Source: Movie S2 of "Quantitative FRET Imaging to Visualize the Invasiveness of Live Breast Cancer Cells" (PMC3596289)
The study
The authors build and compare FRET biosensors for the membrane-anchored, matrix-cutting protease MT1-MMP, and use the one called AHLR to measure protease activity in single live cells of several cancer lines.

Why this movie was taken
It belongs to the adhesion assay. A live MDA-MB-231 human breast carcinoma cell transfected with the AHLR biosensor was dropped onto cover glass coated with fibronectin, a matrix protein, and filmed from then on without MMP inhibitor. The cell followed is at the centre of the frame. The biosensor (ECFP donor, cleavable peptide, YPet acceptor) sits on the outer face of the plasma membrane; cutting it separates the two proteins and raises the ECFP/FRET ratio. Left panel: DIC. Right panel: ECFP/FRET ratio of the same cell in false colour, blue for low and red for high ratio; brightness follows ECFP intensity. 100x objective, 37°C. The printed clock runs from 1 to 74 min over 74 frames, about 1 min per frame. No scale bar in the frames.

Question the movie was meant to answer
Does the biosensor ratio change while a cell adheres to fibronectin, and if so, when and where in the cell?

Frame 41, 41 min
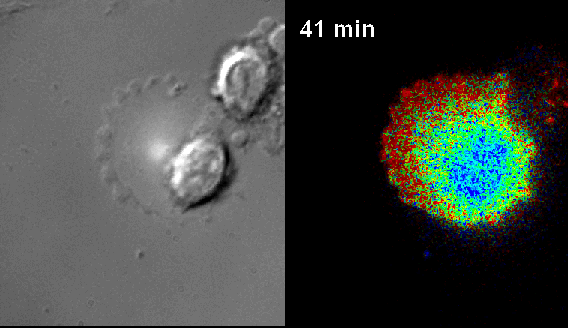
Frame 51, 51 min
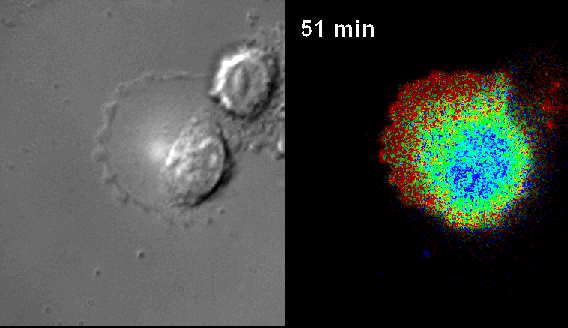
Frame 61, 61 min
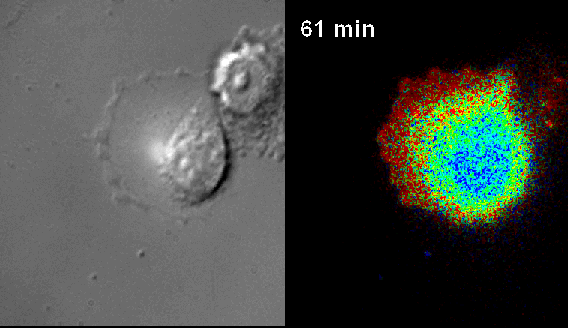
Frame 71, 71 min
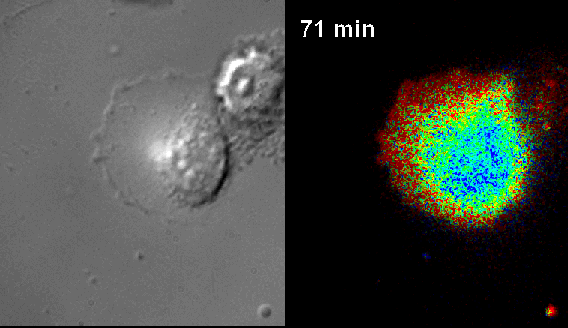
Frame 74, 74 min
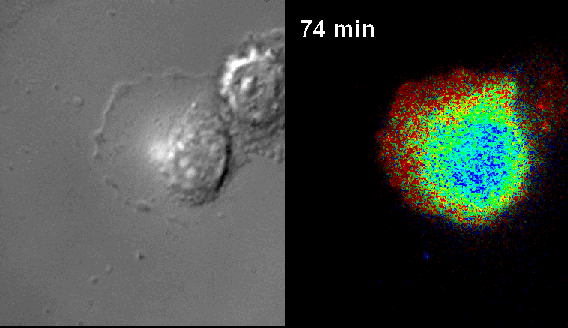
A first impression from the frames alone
A steep ratio gradient holds still for about 40 min, which is odd for a mobile, irreversibly cut membrane sensor. Seen: after about 34 min the high-ratio crescent, the intermediate belt and the low-ratio body keep nearly the same layout to 74 min. Known: cutting is irreversible, and single-pass membrane proteins usually diffuse fast enough to mix across a lamella within minutes to tens of minutes. Inference: freely diffusing cleaved sensor should blur the gradient. A stable gradient needs local cutting with rapid removal or replacement, a diffusion barrier or immobilised sensor, or an optical cause: surface sensor in the thin sheet against intracellular intact sensor or background. The notes invoke balanced supply but do not ask why the pattern fails to mix.

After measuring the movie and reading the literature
A steady edge-to-centre sensor gradient, cause untested
In one spread breast cancer cell the thin edge keeps a high protease-sensor signal and the thick centre a low one for 40 minutes without visible blurring; sensor hidden inside the thick centre could explain this, but a key test of that idea came out weak and the cause remains untested.

The deciding tests, surface-only imaging and photobleaching of the sensor, cannot be run on this movie, and the nearest test that could be run went largely against my preferred cause. At fixed places the ratio barely follows ECFP brightness over time (median r -0.10 in 44 boxes; brightening boxes shift a third as far as predicted; 2 of 5 dimming boxes shift the predicted way).

What is seen: in the one cell filmed (1 of 1), after about 34 min the red lamella, mixed belt and blue body stand still. Lamella index 0.84, core 0.18 and the mid-colour contour at 62 +/- 2 px show no drift, and the belt does not widen. Maps 40 min apart correlate at 0.93, against 0.96 for neighbouring frames and 0.78 during spreading. About 60% of rim pixels are clipped at red, so slow change there would be hidden.

The first reader's puzzle is fair. Cut ECFP stays anchored. In a closed disc model D of 0.1-0.2 um2/s would leave 1-8% of the contrast after 40 min, and related membrane proteins measure 0.11-0.38. This sensor's own mobility is unmeasured.

The puzzle assumes that every pixel reports surface sensor. The body is thick and bright and may add uncut sensor from inside the cell. In space this fits: ratio falls with brightness at equal distance from the edge in 41 of 41 frames, while distance adds nothing consistent. In time it fits poorly, and it differs by sector. In Movie S1 body and front redden almost together. I therefore put two-pool mixing at about 45%, a surface steady state of delivery, cutting and removal at about 30%, and immobile sensor at about 10%. Each mechanism is inference.

Background alone is unlikely. With GM6001 the rim is bluer than the centre in 2 of 2 spread cells in stills and in Movie S1 before washout, where the reversed relation with brightness holds in 17 of 18 frames. Cutting is needed for the red rim.

The source paper shows this cell in Fig 5A and credits active lamellipodia; its whole text does not discuss persistence, mobility or an internal pool. Its red rim with greener centre also appears in single stills of HeLa with MT1-MMP and of MDA-MB-231 after two days on collagen, so the pattern is not new. What is left is a measured steadiness in one cell and a caution that the map need not show where cutting occurs. Interest is low.

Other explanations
(1) Surface steady state, about 30%: uncut sensor delivered centrally, cut as it spreads, cut product removed. For: my radial model with cutting 0.0023/s (half-time 5 min, read roughly from Fig 4A) holds contrast 0.51-0.88 at D 0.1 um2/s if central replacement is 0.001-0.005/s (0.14 at 40 min for 0.0001/s); it does not need ratio to follow brightness in time. Against: replacement every 3-17 min is assumed, not measured. (2) Immobile or confined sensor, about 10%: without supply, 85% of contrast survives 40 min at D 0.01, 30% at 0.05, 8% at 0.1, 1% at 0.2. Published D is 0.11-0.18 for other membrane-tethered sensors and 0.19-0.38 for one single-pass receptor; AHLR itself is unmeasured. (3) Dim-pixel background, about 8%. For: the nearly dark neighbour zone reads red (p 0.85-0.88). Against: under GM6001 the rim is bluer than the centre in 2 of 2 spread cells in stills (Figs 5B, 6A) and Movie S1 before washout has a bluer front (0.29-0.33 v 0.44-0.47 up to frame 16), with ratio rising with brightness in 17 of 18 frames (median +0.20). (4) Clipping: makes the rim look flat, but not the mid-colour contour or core. About 7% is left for other causes or mixtures.

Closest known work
Nearest: PMC3596289 (opened, whole text), the source: same cell and gradient; what is left as new is only the 40-min steadiness measurement and the question why it does not mix. PMC2517613 (opened in passages): FRAP and diffusion correction for membrane Src sensors, D 0.11-0.18 um2/s; same concern that mobility distorts activity maps, but a different, intracellular kinase sensor, not a protease-cut one. PMC3325185 (opened in passages): MT1-MMP at invadopodia renewed by vesicles, time constants 26 s and 259 s, negligible lateral diffusion; same protease, not the sensor or lamella. PMC5579168 (opened in passages): single-pass receptor D 0.19-0.38 um2/s, and overexpressed full-length receptors largely retained in perinuclear membranes; no protease sensor. PMC8445963 (opened in passages): TC10 sensor and MT1-MMP exposure at invadopodia; no MT1-MMP cleavage sensor in the passages. The earlier NL-biosensor paper (source reference 29) was not found, so whether it measured sensor mobility is unknown.

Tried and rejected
Repeated frames: none. Progressive blurring: belt does not widen. Bleaching as driver: brightness in a fixed band rises (+0.083 per 40 min, P=1e-9) while p there does not change (-0.011, P=0.45), which also speaks against a strict brightness rule. Sector-averaged two-pool line (R2 0.99): dropped as evidence because both axes contain brightness. Claim that the ratio is set by brightness alone: rejected by the fixed-place and sector tests. Absolute ratios: not recoverable because of clipping. The diffusion model is a flat disc of 36 um radius, somewhat larger than this cell, so its times are order-of-magnitude.

